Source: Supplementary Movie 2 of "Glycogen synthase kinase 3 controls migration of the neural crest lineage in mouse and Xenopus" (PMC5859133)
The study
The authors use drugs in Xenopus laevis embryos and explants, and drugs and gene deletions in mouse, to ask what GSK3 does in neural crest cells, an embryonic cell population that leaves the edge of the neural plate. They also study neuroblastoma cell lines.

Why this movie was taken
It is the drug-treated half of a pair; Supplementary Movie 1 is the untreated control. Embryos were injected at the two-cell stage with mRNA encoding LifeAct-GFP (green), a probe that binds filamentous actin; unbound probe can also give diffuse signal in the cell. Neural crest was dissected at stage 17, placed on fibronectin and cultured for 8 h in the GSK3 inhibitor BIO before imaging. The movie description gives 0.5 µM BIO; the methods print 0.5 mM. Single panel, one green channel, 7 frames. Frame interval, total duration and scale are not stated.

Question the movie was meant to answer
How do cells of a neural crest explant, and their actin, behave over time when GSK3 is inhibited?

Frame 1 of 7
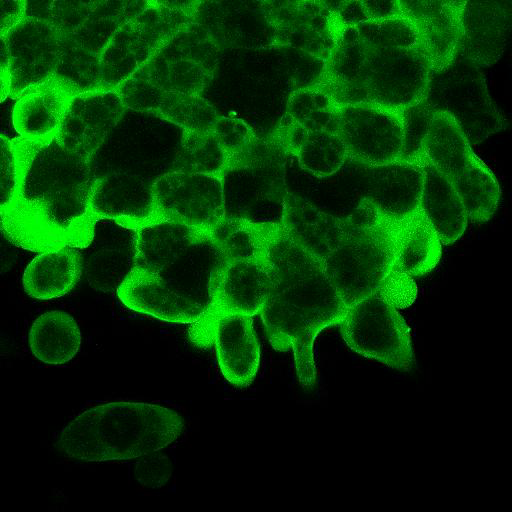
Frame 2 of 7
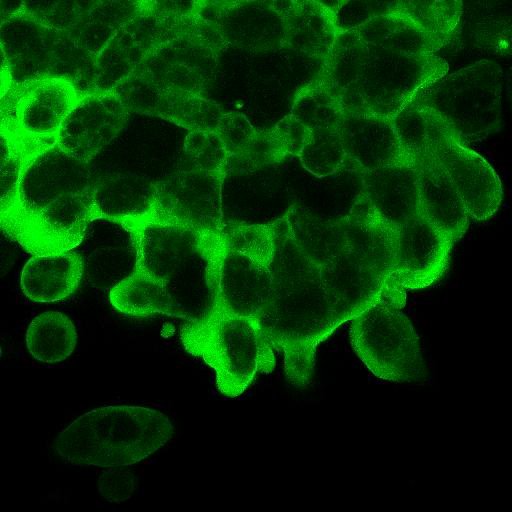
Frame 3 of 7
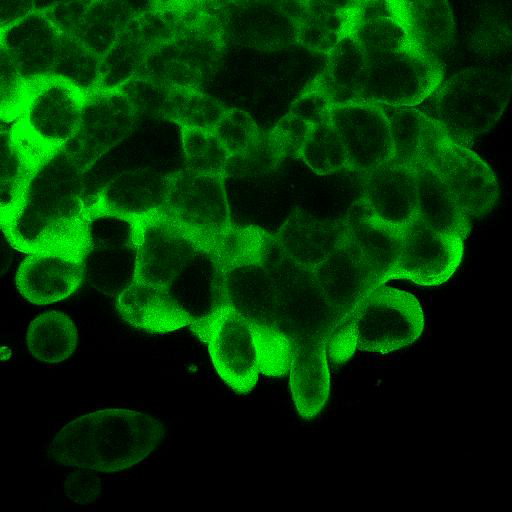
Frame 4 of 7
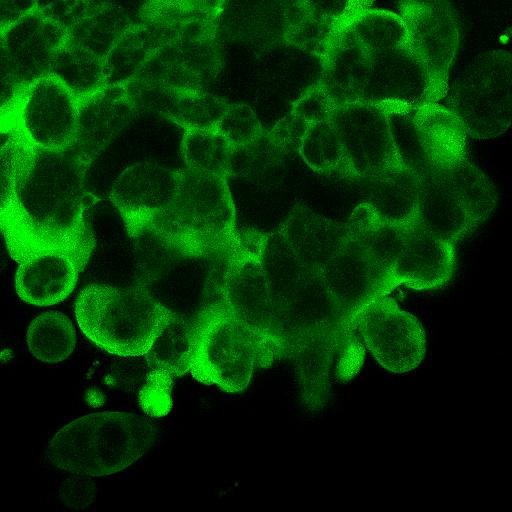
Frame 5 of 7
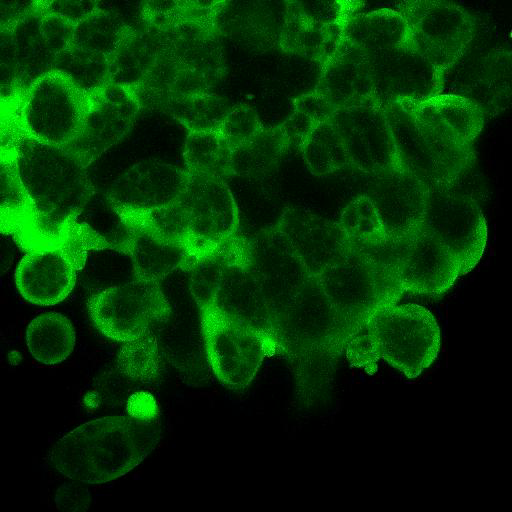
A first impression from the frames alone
Yolk-free lobes appear at changing positions around one edge cell, possibly a circus movement. Frames: a bright, evenly filled lobe lies on the left flank in frame 1, around the left, tip and right in frame 2, as a large lobe on the right in frame 3, along the lower left in frame 4, as a small knob on the right in frame 5, as a club on the right plus a lobe on the left in frame 6, and mainly on the left in frame 7. The lobes lack the dark inclusions seen in cell bodies. Known: dissociated amphibian embryonic cells can show circus movements, in which a clear bleb travels round the cell. Inference: under BIO this cell may use rotating blebs instead of a fixed front, spending cortical activity without net travel. Seven frames cannot separate rotation from independent blebs or from lobes of neighbours.

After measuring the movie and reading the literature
Bright lobes flank a cell, rotation not shown
Smooth bright bulges swell and shrink beside one cell at the edge of a drug-treated frog neural crest explant, but bright material sits on both sides at once in 4 to 7 of the 7 frames depending on the cutoff, so one bulge travelling round the cell is not supported and we cannot tell which cell owns the bulges.

The tests that would settle this finding cannot be run here: no membrane marker shows which cell owns each lobe, seven frames of unknown interval cannot follow a fast bleb, and there is one explant per condition.

Frog embryonic cells are packed with yolk, so parts without yolk look smooth and evenly bright with a diffuse probe. The first reader saw such lobes at changing positions around one edge cell in BIO and suggested a bleb circling it.

The lobes are real in this one cell: 127-253 grey levels against 43-94 in the cell body, with strong size changes and no drift or repeated frames to explain them. The description of a single moving position does not hold. Bright material lies on both left and right in 4 to 7 of 7 frames, depending on cutoff; a simulated single bleb of similar size gave none, though that follows largely from its geometry. Hand-measured angles stay in separate left (158-229 degrees) and right (343-32 degrees) ranges. Some results go the other way: the free tip also carries thick bright material in 2-4 of 7 frames, clearest in frames 2 and 3, the right lobe is faint in frame 4, and the left signal in frames 3 and 5 is a shoulder or stalk. Several rotating blebs, or turns between frames, are not excluded.

Ownership is unresolved. A dark gap isolates the right lobe in frame 1, but that is one of 14 lobe profiles. Lobes are 2.4-4.0 times brighter than the cell's tip in frames 5-7, but match it in frames 1-3 (0.74-1.20), and the tip may be leaving focus. I favour separate bleb-like lobes, probably from more than one cell; pressure-driven blebbing is inferred from shape only.

Nothing ties this to BIO. The one Xenopus control movie also has filled bright lobes and, in one cell, a clear crescent that changes place. My lobe counts cannot compare rates and show no BIO excess.

In the passages read and figures viewed (2-5; Supplementary 1, 2 and 5), the paper does not describe these lobes. It reports reduced dispersion in frog and retracting, irregular protrusions in BIO-treated mouse cells. The cited LifeAct stills are absent from Supplementary Figure 2. Xenopus neural crest blebs after loss of PTK7 and cadherin-11; the nearest is PMC4683079. What is left is one cell with similar lobes under another treatment: a minor, unproven case of a known behaviour.

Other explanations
Shares of the 75%: lobes of more than one cell, including neighbours, about 45%; all from this cell, about 30%. 
Neighbour origin, for: a dark gap (minimum 15 grey levels) between the right lobe and the cell in frame 1, and lobes 2.4-4.0 times brighter than the cell tip in frames 5-7 (6 of 14 lobe measurements); left lobe joins a bright stalk between cells. Against: a clear gap in only 1 of 14 lobe profiles; in frames 1-3 lobes match the tip in brightness (ratios 0.74-1.20, 6 of 6), and the tip may dim because it leaves focus, so the brightness mismatch is weak evidence. 
Circus movement of a bleb: about 5-10%. For: side dominance changes and frame 2-3 tip material could be a travelling crescent. Against: two-sided signal. Several rotating blebs, or turns between frames, cannot be excluded. 
Focus or cells sliding through the plane as main cause: about 15-20%. For: the tip falls from 188-228 (frames 1-3) to 58-129 (frames 4-7). 
Dying margin cells: possible contributor; bright debris near x 142-160, y 393-405 in frames 4-6; untested.

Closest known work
Nearest: PMC4683079 (opened): Xenopus neural crest explants lacking PTK7 disperse poorly, round up, and some show movement reminiscent of blebbing, with round cells moving/blebbing for up to a couple of hours. Same cells and explant assay; differs in perturbation. 
PMC12083869 (opened): Ptk7 morphants lose filopodia and lamellipodia and bleb; rescued by Trio. 
PMC3877381 (opened): Xcad-11-depleted Xenopus neural crest blebs instead of making protrusions. 
PMC5532237 (opened): Dictyostelium blebs favour concave regions; only a lead for lobes in clefts. 
PMC3863412 (opened): Xenopus germ cells with bleb-like protrusions; no rotation in passages read. 
PMC3989058 (opened): bleb review, no circus passage returned. 
Searches for circus movement returned no open paper on it, so that comparison rests on background knowledge. Left as new: only similar lobes seen beside one cell in BIO.

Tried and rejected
My earlier draft said bright lobes flank the cell in all seven frames; the sector test holds that only at the lowest cutoff, so it is narrowed to 4-7 of 7. It also used the brightness mismatch as evidence for neighbours; frames 1-3 go against it (6 of 6 ratios 0.74-1.20), so that is lowered. 
Angle thickness map: no thick tip material in frames 4-7 at 60-100 deg (at most 11 px, frame 4), but present in frames 1-3. 
BIO versus control lobe count, 2-4 versus 2-10 regions per frame: not valid as a rate, since it catches whole bright cells and misses small knobs, but it gives no support for a BIO excess. 
A control cell shows a thick clear crescent that changes place in frames 1-6, against a BIO-specific effect. 
Drift and repeated frames rejected. Movie 7: spiky protrusions and small beads, sampled only.

